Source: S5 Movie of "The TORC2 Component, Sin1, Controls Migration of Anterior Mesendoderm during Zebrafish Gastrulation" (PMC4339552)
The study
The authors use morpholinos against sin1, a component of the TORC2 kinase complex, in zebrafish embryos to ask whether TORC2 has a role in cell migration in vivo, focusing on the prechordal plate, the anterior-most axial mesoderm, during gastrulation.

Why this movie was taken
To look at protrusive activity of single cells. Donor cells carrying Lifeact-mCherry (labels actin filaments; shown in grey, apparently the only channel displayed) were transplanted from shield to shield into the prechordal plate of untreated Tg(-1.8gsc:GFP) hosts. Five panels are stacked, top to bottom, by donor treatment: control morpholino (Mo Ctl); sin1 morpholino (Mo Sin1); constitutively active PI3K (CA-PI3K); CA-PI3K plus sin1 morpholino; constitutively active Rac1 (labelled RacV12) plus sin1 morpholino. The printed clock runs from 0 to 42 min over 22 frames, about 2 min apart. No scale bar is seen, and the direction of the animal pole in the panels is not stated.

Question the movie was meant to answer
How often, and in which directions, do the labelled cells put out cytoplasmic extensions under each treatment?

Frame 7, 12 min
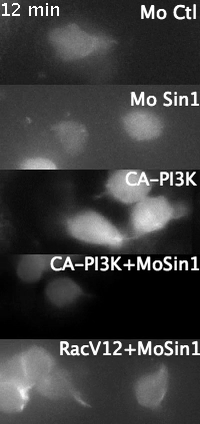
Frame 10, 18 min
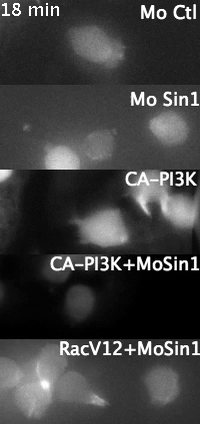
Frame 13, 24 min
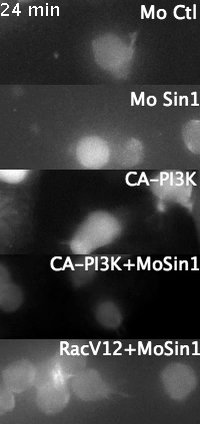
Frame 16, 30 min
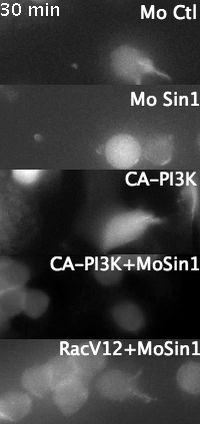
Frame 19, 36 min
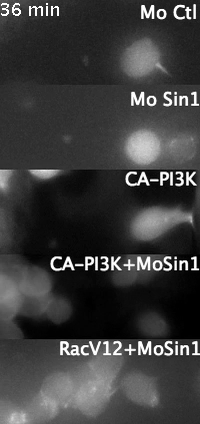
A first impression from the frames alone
One CA-PI3K cell stalls and slips back while donors in the same field advance, then moves on as its front flips. Seen: the central cell barely advances from 14 to 20 min and slips back slightly by 24 min while its arm points rearward. The donor ahead keeps advancing, and the donor entering behind also moves forward slightly. From 26 to 30 min, a forward finger and then an actin-ribbed point form and the cell advances more than half its length. Inference: stage drift cannot hold back one cell alone, so this cell is either actively driven by its protrusion or transiently anchored. It is the clearest motion relative to other donors in the movie.

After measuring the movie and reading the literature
One overactive-PI3K cell pauses, backs up, catches up
In one fish embryo, one migrating cell with its PI3K signal stuck on stopped, backed up for about four minutes and then ran forward again while neighbouring cells kept advancing; the cause is untested.

The test the mechanism most needs came out against it. If the protrusion drives this cell, arm direction should predict its steps. It did not: circular-shift p was 0.33 for the next step and 0.24 for the previous one, and 5 of 7 frames with a rear-weighted outline were followed by a forward step. The outline measure is crude, since it includes body elongation. Host-nucleus tracking, arm cutting and replicate CA-PI3K embryos are not available.

The motion itself is real. The central CA-PI3K cell slowed over frames 8-11, moved back about 8 px between 20 and 24 min, then ran forward at about 9-10 px per 2 min. Its front edge retreated too. The lead donor's edge, the rear donor's edge and the left tissue boundary all shifted forward meanwhile, although arm retraction and entry into the crop inflate the donor measures. Stage drift cannot explain opposite motions within one panel.

The count is small. One of three trackable CA-PI3K donors reversed, and the other two could be tracked only briefly, outside the stall itself. None of five cleanly tracked cells in the other four panels stepped back, over 68 steps. Each panel is one field, so this does not show that CA-PI3K causes reversals.

By eye, the retreat coincides with the largest rear arm and recovery with a new front finger. But slowing began 4-6 min before that arm was large, rear filopodia at frames 4-6 did not stop the cell, and the upper donor advanced while putting out bright sideways and down-pointing arms. I favour a passing loss of front-rear polarity (about 45%). Contact with donors ahead (about 25%) and obstruction by unlabelled host cells (about 25%) remain open. Whether the arm pulls or anchors is untested.

The source reports frequent, randomly oriented CA-PI3K extensions (Fig 4). It plots motion only for control and sin1 morphants (Figs 2 and 3). It states that cells lacking Sin1 are carried at normal pace in wild-type hosts, which is why one cell moving back is mildly interesting.

The kind of behaviour is known: lateral mesendoderm cells alternate runs and tumbles, and some tumbles resolve through a new actin-rich front (PMC5010735). What remains is one CA-PI3K prechordal plate cell doing so against its neighbours. The source's own references 35 and 38 were not read. My base-rate attempt on control nuclei failed its positive control and is not used.

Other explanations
1. Contact with donors ahead, tether or contact withdrawal (about 25%). For: front arm meets the leading donor at frames 4-7; thin thread at frame 8; faint strands between the cells at frame 11. Against: a tether to advancing cells should pull forward; contacts cannot be resolved.
2. Obstruction or carriage by unlabelled host cells, or a slower position in the plate (about 25%). For: arm direction does not predict steps; no host label is shown. Against: recovery coincides with a new front protrusion.
3. Drift, registration or focus (about 5%). Against: objects in one panel move oppositely in the same frames; core size steady.
4. Division or death: no rounding, split or fragments seen.

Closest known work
Nearest: PMC5010735 (opened). Zebrafish lateral mesendoderm cells alternate runs (about 5 min, forward actin-rich protrusions) and tumbles (about 3.1 min, slow, poorly directed); about 15% of tumbles turn by a new leading-edge actin protrusion. Same: stall, unfocused protrusions, new front, run. Left as new: one CA-PI3K prechordal plate cell moving back relative to neighbours, with a slow phase of about 10 min.
PMC4339552 (source, opened): randomised CA-PI3K protrusions; no motion of these cells.
PMC2994655 (opened): lower membrane-to-cortex attachment reduces persistence and net speed of prechordal plate cells; blebbing, not PI3K.
PMC6365057 (opened): Fz7-mutant prechordal plate slows and moves back, as a population.
PMC11871229 (opened): nhsl1b in lateral mesoderm persistence; no such event in the passages read.
The source's references 35 and 38 were not found and not read, so prior reports there cannot be excluded.

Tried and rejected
Rigid drift: rejected, opposite motions in one panel.
Arm-biased centroid: rejected, core and front edge both retreat.
Arm direction predicts motion: not supported (circular-shift p = 0.33 and 0.24; 5 of 7 rear-weighted frames followed by a forward step). The MoCtl cell gave Spearman 0.64, p = 0.002, but both its series decline over time, so this is confounded.
Debris as a fixed reference: abandoned, detected spot jumps.
Base rate from S2 nuclei: the first linking could not detect reversals by construction. The second found 1.2% backward steps, but detected 0 of 200 planted stalls. Neither is used.
Invalid tracks: RacV12 cluster cell, dim MoSin1 cell, upper CA-PI3K donor at the 0.65 threshold.

